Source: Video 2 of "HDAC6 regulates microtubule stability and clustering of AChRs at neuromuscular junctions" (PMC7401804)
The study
The authors examine microtubules, their acetylation and the tubulin deacetylase HDAC6 at the neuromuscular junction, using mouse muscle and cultured C2C12 mouse myotubes, which form clusters of acetylcholine receptors (AChRs) on their surface.

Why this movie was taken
It is part of a set of live recordings of AChR clusters under drugs that act on microtubules. C2C12 myotubes differentiated for 4 days on a Matrigel coating were incubated with α-bungarotoxin–Alexa 488 (green), which binds AChRs, then washed; receptors inserted after labelling are therefore not stained. Microtubules themselves are not labelled. Left panel: nocodazole (10 µM, destabilises microtubules). Right panel: taxol (10 µM, stabilises microtubules). There is no untreated panel in this movie. Widefield-type live imaging on an IncuCyte ZOOM at 37°C, one image every 30 min for 12 h; elapsed hours are printed at bottom right (the first usable frame reads 2 h). No scale bar is given.

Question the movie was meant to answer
What happens over time to AChR clusters already present on the myotube surface when microtubules are destabilised or stabilised, and does it differ between the two drugs?

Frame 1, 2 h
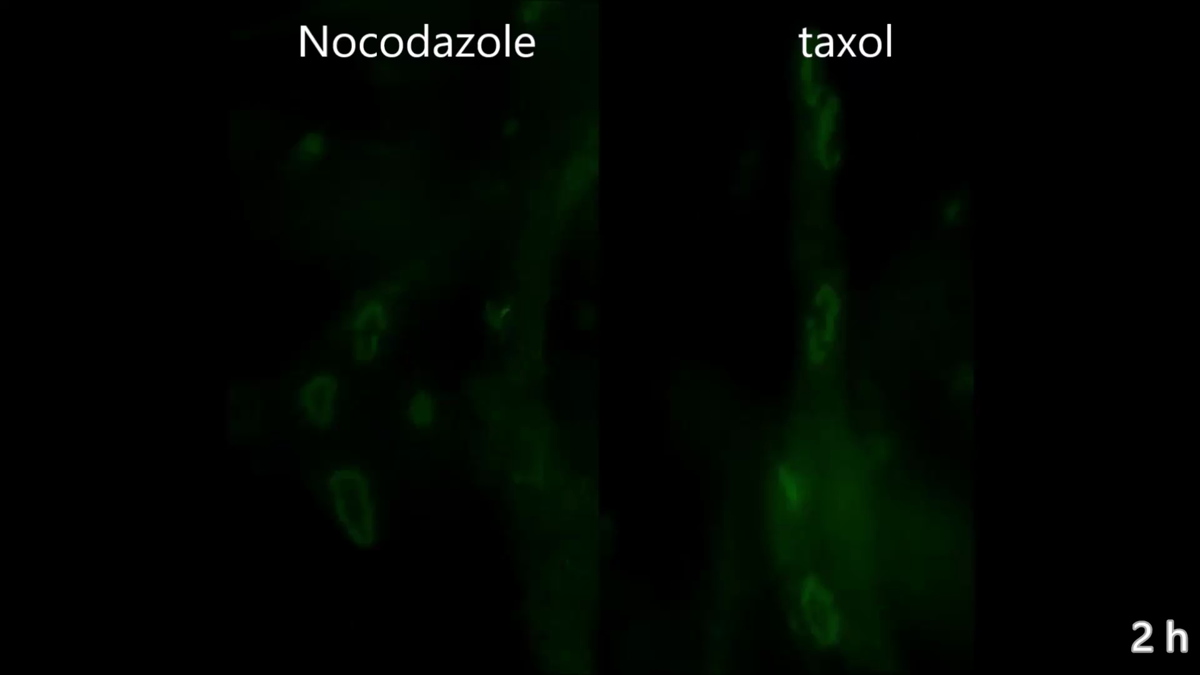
C2C12 myotubes, multinucleated fibres formed by myoblast fusion, gather AChRs into dense surface patches without any nerve. In related cultures, laminin in the matrix promotes such clusters, rapsyn anchors the receptors to one another and to cortical actin, and MuSK signalling maintains the scaffold. Openings in the patches, where receptors are sparse, are associated with actin-rich podosomes in other studies, and are thought to reflect maturation from a plaque toward a perforated form. Microtubules bring receptor-carrying vesicles to the clusters and probably also influence the cortex around them. Because α-bungarotoxin marked only receptors exposed during the pulse, the movie follows this cohort as it is retained, dispersed or internalised; it cannot show unlabelled replacements.

At 2 h, organised clusters are present under both drugs. In nocodazole, several myotube clusters are closed or nearly closed rings around receptor-poor centres, alongside smaller compact plaques. In taxol, one long myotube carries a row of clusters, some looped and perforated, over a diffuse glow that is probably out-of-focus label or autofluorescence. Nocodazole usually depolymerises dynamic microtubules well within this time, so cluster architecture apparently does not collapse at once, although stable microtubules may survive, and without an earlier or untreated frame, prior losses cannot be excluded.

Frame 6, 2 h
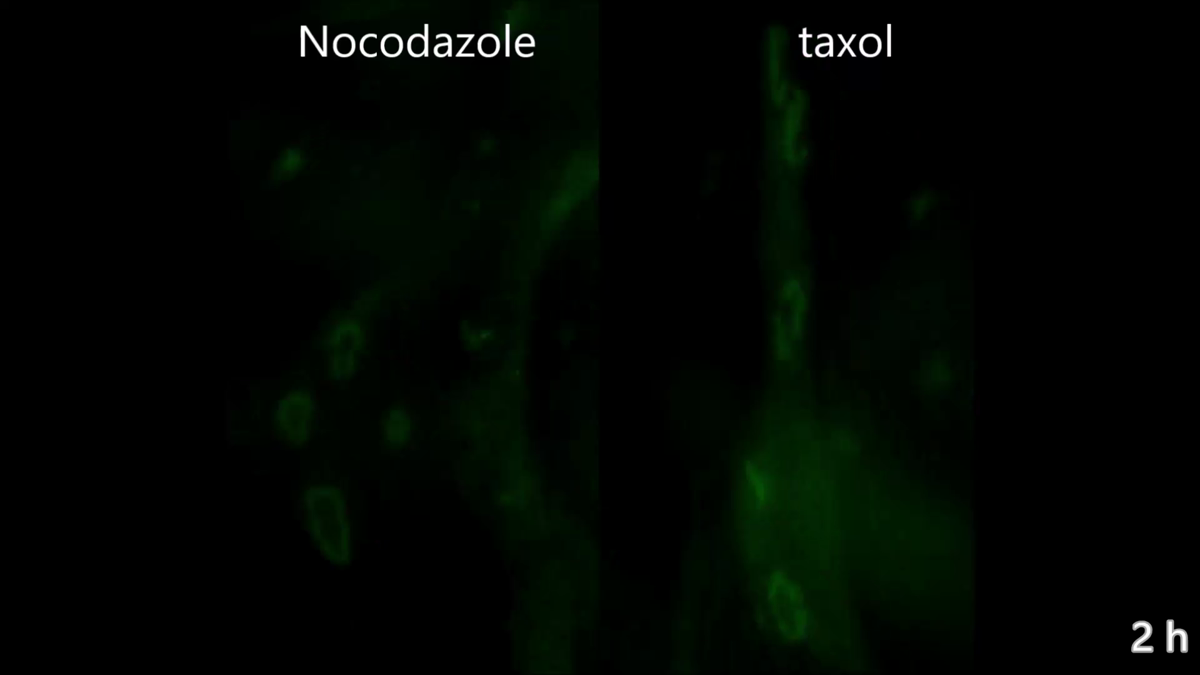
The labelled receptors stay anchored in their main clusters under both drugs over this short interval; the clock still reads 2 h and prints only whole hours, so the step cannot be timed exactly. In nocodazole, the myotubes keep their ring-shaped clusters with receptor-poor centres and the neighbouring compact plaque. In taxol, the long myotube retains its perforated clusters in the same order and spacing. These clusters shift together within each panel, which fits field displacement rather than receptors migrating along the membrane. The exception is a small V-shaped patch beside the diffusely glowing nocodazole myotube, where the brighter limb swings slightly toward that myotube, relative to the rings. That small patch may lie on membrane that is being pulled.

This persistence suggests that the scaffold of rapsyn and cortical actin can hold existing receptors for a while without normal microtubule dynamics. It is a weak test, though: in cultured myotubes receptors usually turn over with half-lives of many hours, so little loss is expected yet. Slight differences in sharpness and brightness could be focus, and no drug-specific effect is evident.

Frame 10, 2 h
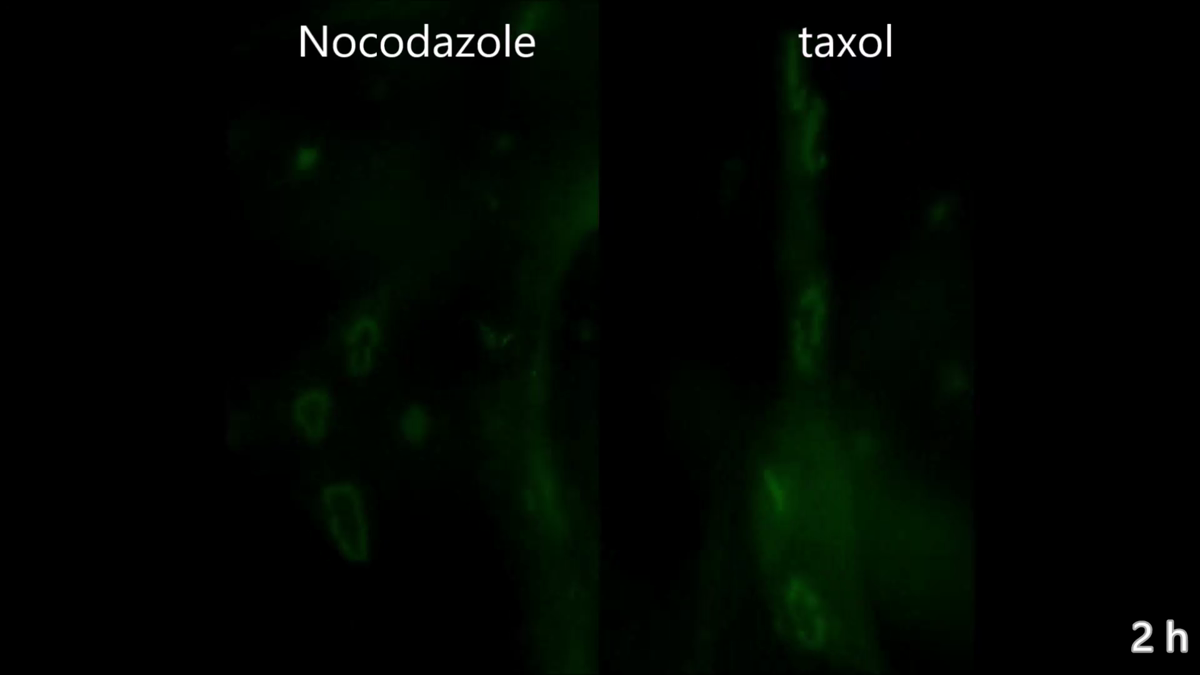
The myotubes still hold their labelled receptors in the same main clusters under both drugs, so the anchoring scaffold has not visibly given way. In nocodazole, the three ring-shaped clusters keep their receptor-poor centres and the compact plaque beside them persists; in taxol, the looped, perforated clusters keep their order along the myotube. Nearly all clusters in each panel shift together, again indicating field displacement rather than lateral receptor movement.

The small V-shaped patch in nocodazole behaves differently: the limb nearer the diffusely glowing myotube keeps moving away from the other limb, which stays in register with the rings. Receptors in that limb are therefore being displaced locally, probably because the membrane carrying them is being drawn out.

The glowing myotube itself looks narrower and brighter along part of its length. It may be contracting, since microtubule loss can release GEF-H1 and raise RhoA activity in other cells (PMC13751295), but a small focus change could explain this equally well.

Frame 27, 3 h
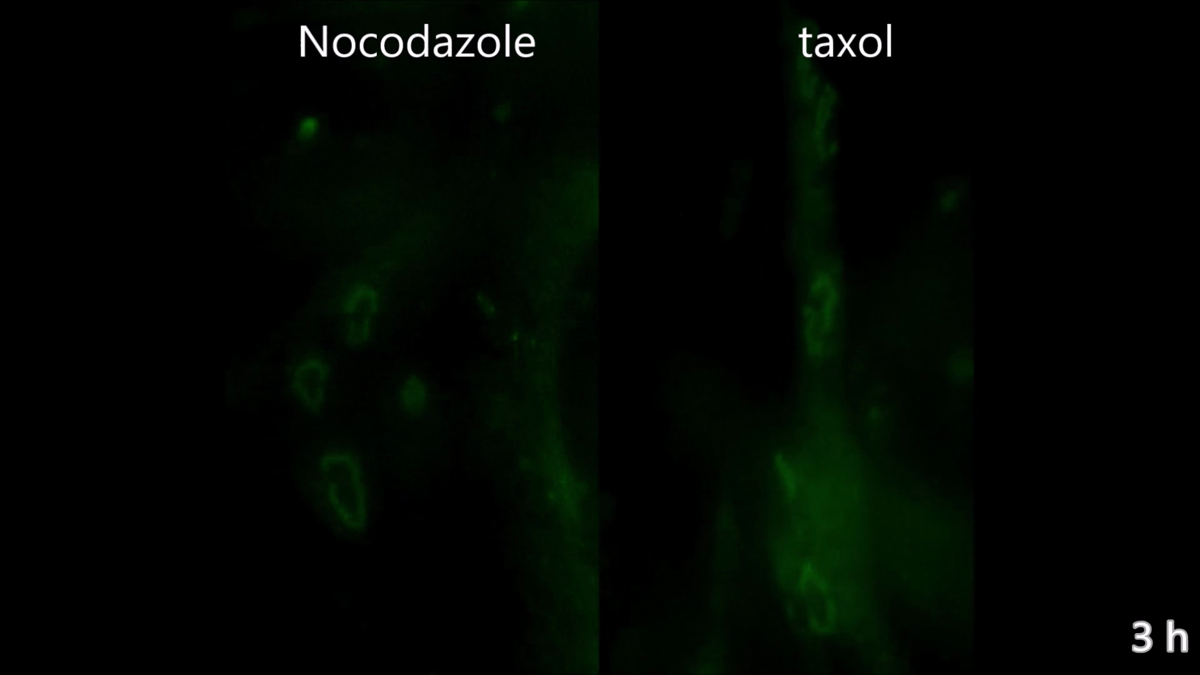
Under both drugs the myotubes keep most of their labelled receptors anchored into the 3 h period, but the finer arrangement is changing. In nocodazole, the three rings and the compact plaque keep their relative spacing, while the largest ring loses receptors from a short stretch of rim on the flank facing away from the plaque, leaving it open there. Local cortical actin or membrane rearrangement could clear such a stretch. In taxol, the clusters persist in order and the lowest loop becomes more angular. The taxol myotube's glowing body dims beside the lowest loop and brightens along its core, so the cell is probably beginning to narrow while its receptor clusters stay put.

The clearest event is in nocodazole: the V-shaped patch beside the diffusely glowing myotube separates into two pieces, and one becomes a punctum that travels to nearly half the length of the largest ring from its stationary partner. Stretching or tearing of the membrane fits this better than endosome transport, because in cultured Xenopus muscle nocodazole nearly stops receptor-carrying endosomes (PMC3934987). Myotubes may differ, and internalisation is not excluded.

The nocodazole myotube now looks broader and more granular, which weakens the earlier suggestion of sustained contraction. One small patch does not establish a difference between the drugs.

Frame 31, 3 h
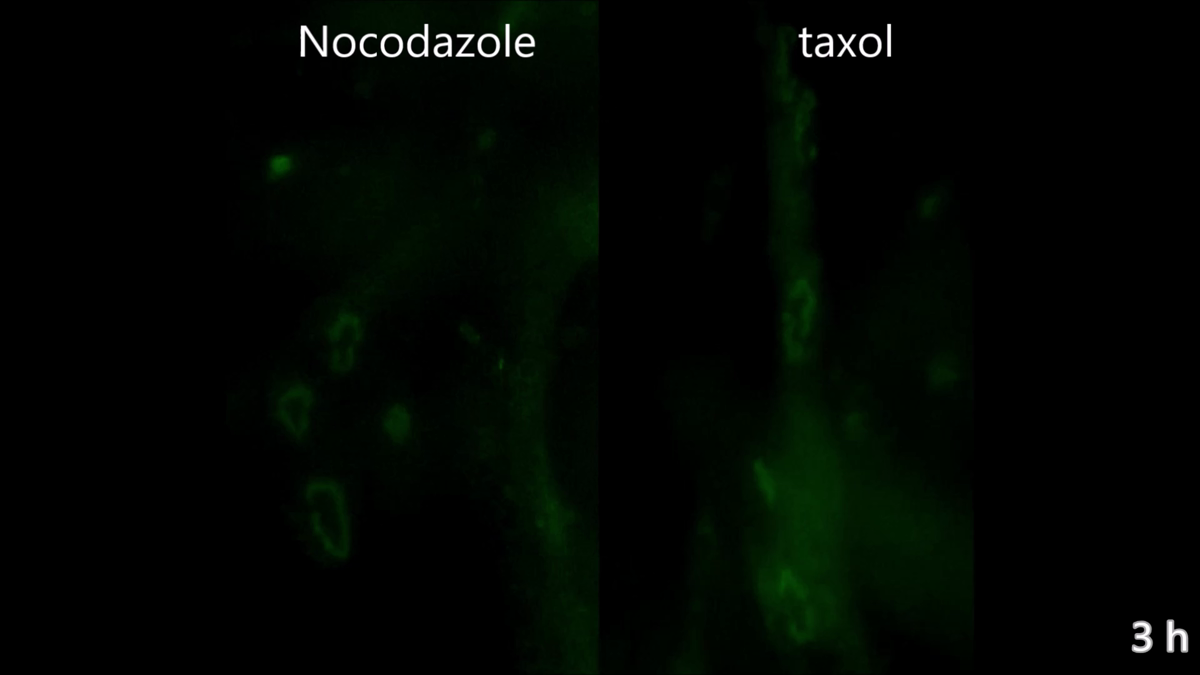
The myotubes again hold their labelled receptors in place under both drugs, with no wholesale loss or dispersal of any large cluster. In nocodazole, the three rings and the compact plaque move together with the field and keep their receptor-poor centres. The largest ring remains open on the flank facing away from the plaque, with the gap if anything clearer although the rest of the rim is sharp, so this is local remodelling rather than a lapse of focus. In taxol, the clusters keep their order and spacing along the myotube, and the middle one still reads as a loop. The myotube's glow keeps receding from the flank between the bar-like cluster and the lowest loop, while both clusters hold position. They are probably held to the substrate as the cell body narrows past them.

The split receptor patch in nocodazole has stopped spreading: the punctum, now slightly elongated, stays about as far from its partner as before. A pause fits a membrane fragment held by local cortex better than steady transport, although one step cannot rule out an internalised vesicle at rest.

The isolated bright body apart from the rings moves farther than they do, so it is probably a separate, loosely attached cell or debris rather than an anchored cluster.

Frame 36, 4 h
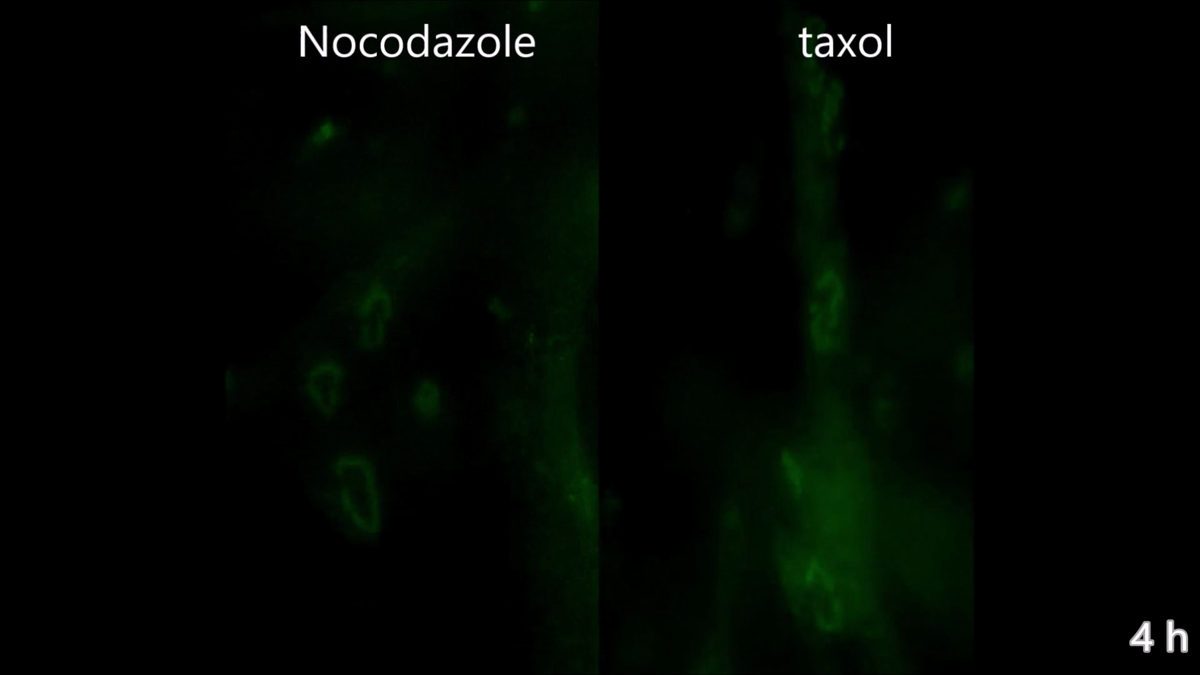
The myotubes still retain their labelled receptors in organised clusters under both drugs at the 4 h mark, so neither microtubule disruption nor stabilisation has visibly dismantled the anchoring scaffold. In nocodazole, the three rings and the compact plaque move together with the field, keeping their spacing and receptor-poor centres. In taxol, the clusters also keep their order along the myotube, and the middle one retains its perforated form. Preserved openings suggest that the cortex still confines receptors laterally, probably through rapsyn and actin.

In nocodazole, the split receptor patch and its punctum keep their separation for another step, further supporting a piece held at the cortex over a steadily transported vesicle. The punctum is fainter, through receptor loss, internalisation or focus. The isolated bright body again outpaces the clusters and has elongated, consistent with a loosely attached cell or debris. The diffusely glowing myotube mostly follows the field, giving no clear evidence of contraction.

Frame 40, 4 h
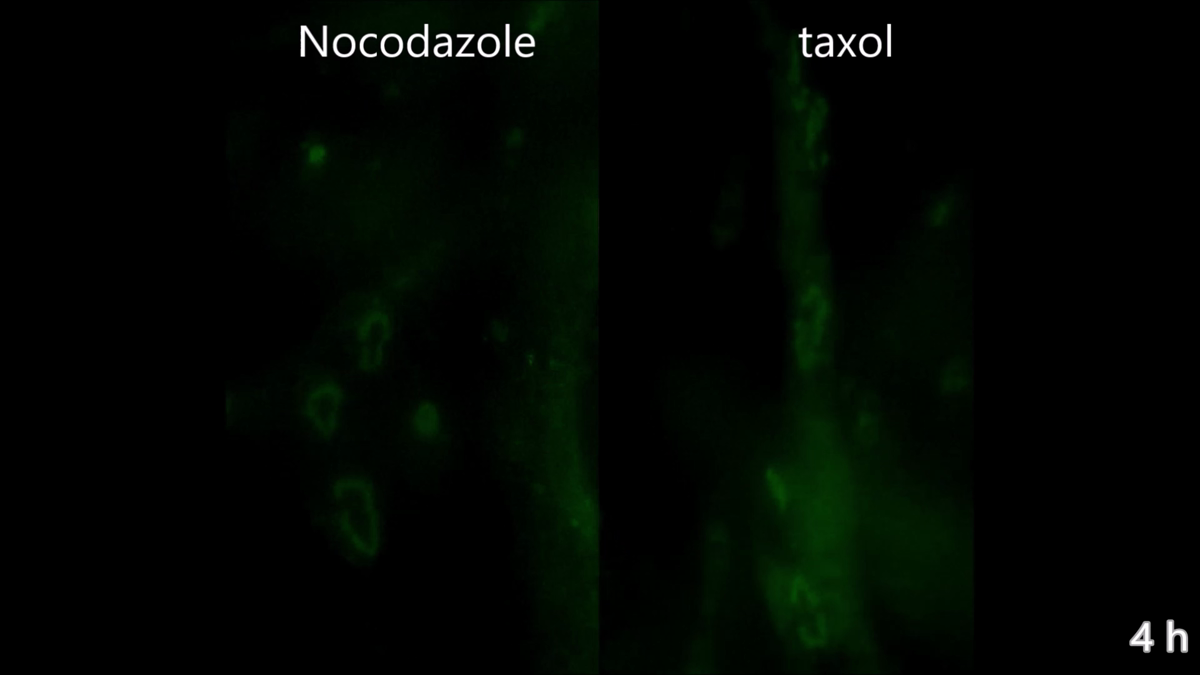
The myotubes still hold their labelled receptors in the same clusters, so the scaffold tolerates both drugs through this interval, with no sign of wholesale dispersal or internalisation. In nocodazole, the three rings and the compact plaque keep their spacing and receptor-poor centres as the field shifts. In taxol, the clusters keep their order along the myotube. The middle cluster looks dimmer but remains looped, while the lowest now reads as an upper arc and a lower arc with weaker sides. Receptors may be thinning locally along that rim as actin or membrane rearranges, but a focus change could produce the same gaps, so I would not call it fragmentation yet.

In nocodazole, the small patches near the diffusely glowing myotube mostly move with the field, which again argues against steady vesicle transport. The isolated bright body has become compact again, so its elongation was transient, perhaps from tumbling or retraction of a loosely attached cell or debris.

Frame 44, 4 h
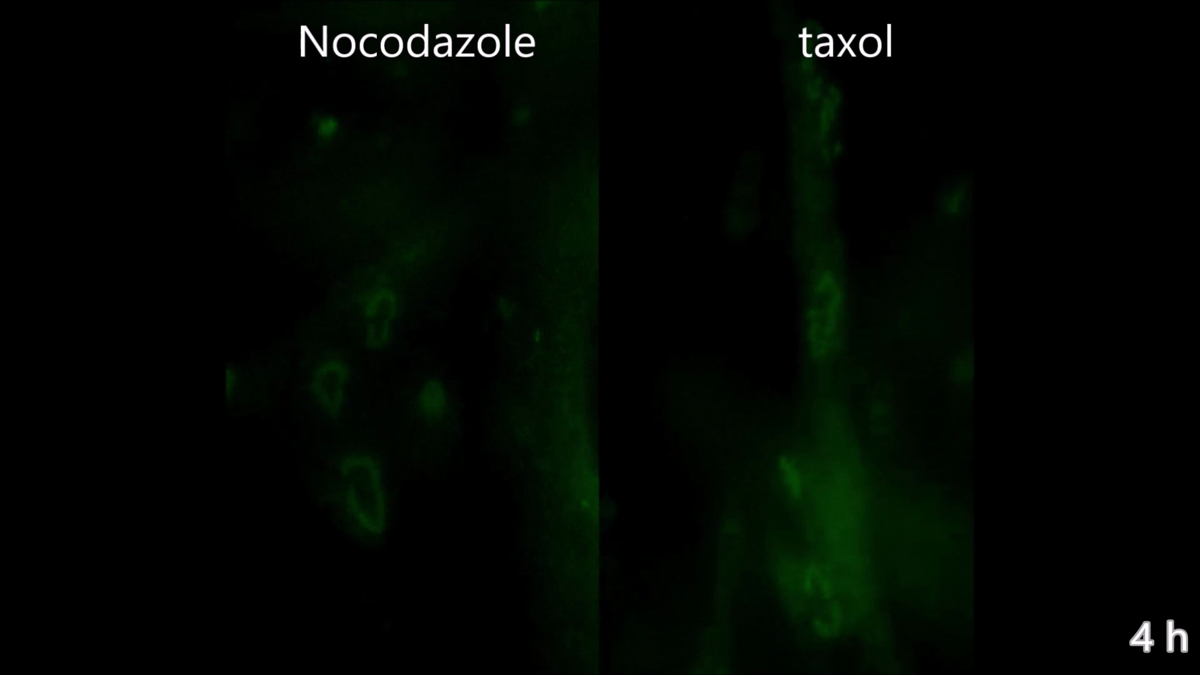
The myotubes keep their labelled receptors in the same organised clusters, so around 4 h neither drug has produced detectable dispersal of the main clusters. In nocodazole, the three rings and the compact plaque move together, with spacing and receptor-poor centres intact, and the largest ring keeps its opening on one flank. The cortical scaffold can therefore apparently still hold this cohort, and its gaps, without normal microtubule dynamics, although surviving stable microtubules remain possible.

In taxol, the lowest cluster again reads as separate upper and lower arcs while its neighbours stay recognisable. That persistence makes a real thinning of the rim somewhat more likely than a one-frame focus lapse, but I would not attribute it to taxol from one cluster. The myotube's body is now narrower and brighter along its core than at 2 h, while the bar-like cluster has stayed in place at its flank. A cell drawing in around fixed adhesions would look like this.

Both pieces of the split patch in nocodazole persist: the slim piece and the bright punctum move with the rings and keep their separation. Receptors in the punctum are therefore neither being lost quickly nor carried on, which favours a fragment held at the cortex.

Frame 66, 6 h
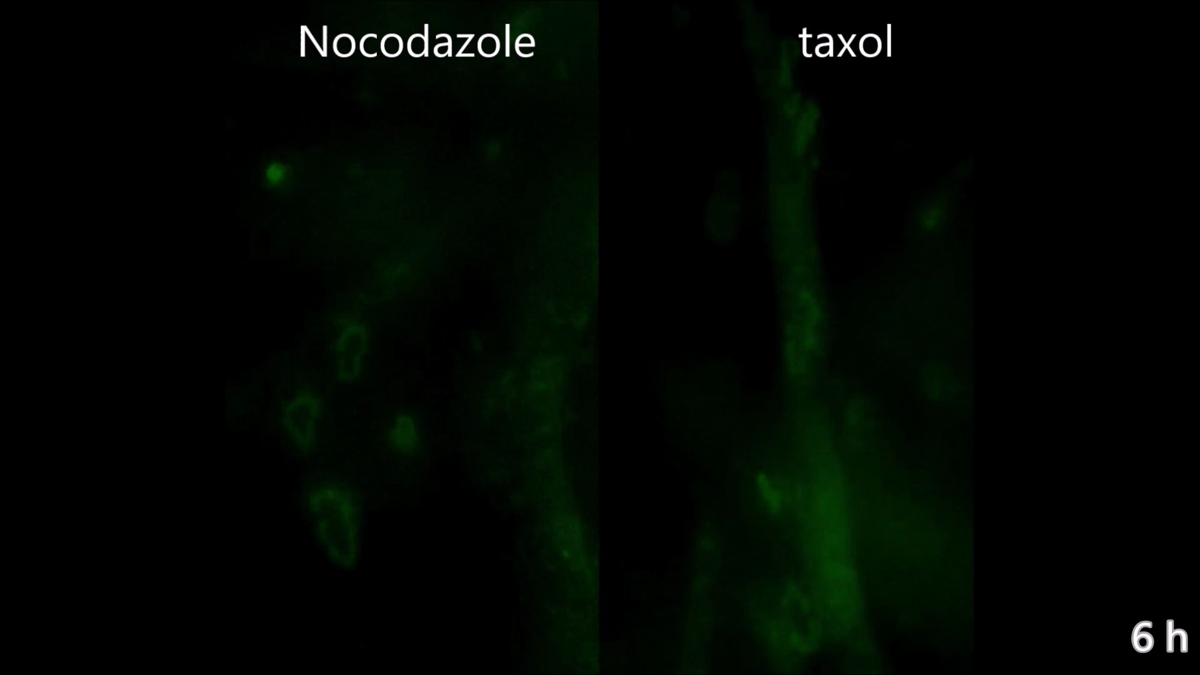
The taxol myotube has narrowed by 6 h: its glowing body has withdrawn by roughly one length of the bar-like cluster since 2 h, leaving that bar and much of the lowest loop on dim ground beside a slimmer, brighter shaft. The receptor clusters have kept their places, so they are probably tied to the matrix or to flat membrane while the cell body contracts or retracts. In other cell types taxanes, like nocodazole, can release GEF-H1 and activate RhoA (PMC13751295), a possible cause that this movie cannot test. The shaft may brighten simply because the cell thickens.

In taxol, the clusters keep their order, with the middle one gradually losing contrast. The lowest again reads as a faint irregular loop, so my earlier leaning toward real thinning of its rim now looks wrong; focus or reversible rearrangement fits better.

In nocodazole, the three rings and the compact plaque hold their spacing and receptor-poor centres. Only the ring farthest from the largest one is clearly paler; the largest ring and the plaque are not, so loss is uneven and turnover cannot be separated from focus. The slim piece of the split patch is fainter but still present. The punctum has faded into the texture of the neighbouring myotube.

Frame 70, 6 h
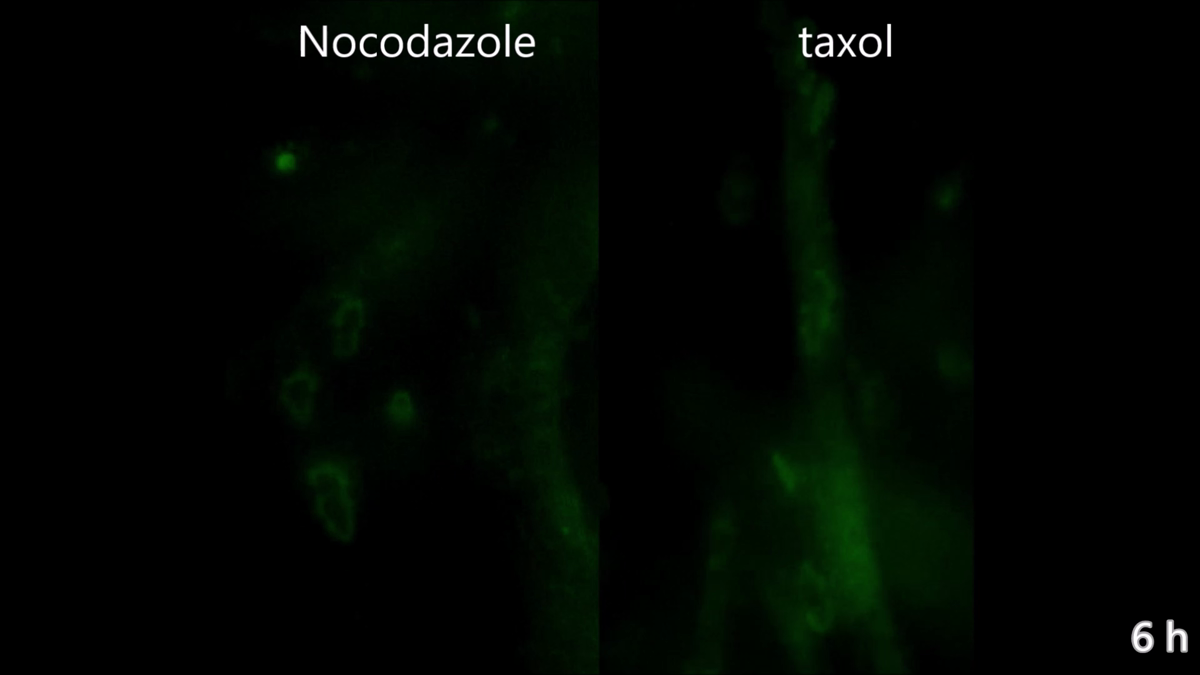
The myotubes still hold their labelled receptors in the same clusters under both drugs, so the scaffold has not visibly given way within the 6 h period. In nocodazole, the three rings and the compact plaque shift together and keep their receptor-poor centres. The rims of the two smaller rings are somewhat uneven but no paler overall than in the previous frame, so this step shows no further turnover of the labelled cohort.

In taxol, the clusters keep their order along the myotube while their detail changes. The short cluster beside it becomes slimmer and straighter, and the lowest loop looks narrower, with its lower end still closed. Local cortical compaction could do this, as could the myotube surface tilting, so I would not call it receptor loss. The closed lower end again argues against lasting breakdown of that rim.

In nocodazole, the isolated bright body now moves in a different direction from the rings, which further supports a loosely attached cell or debris. No drug difference is established.

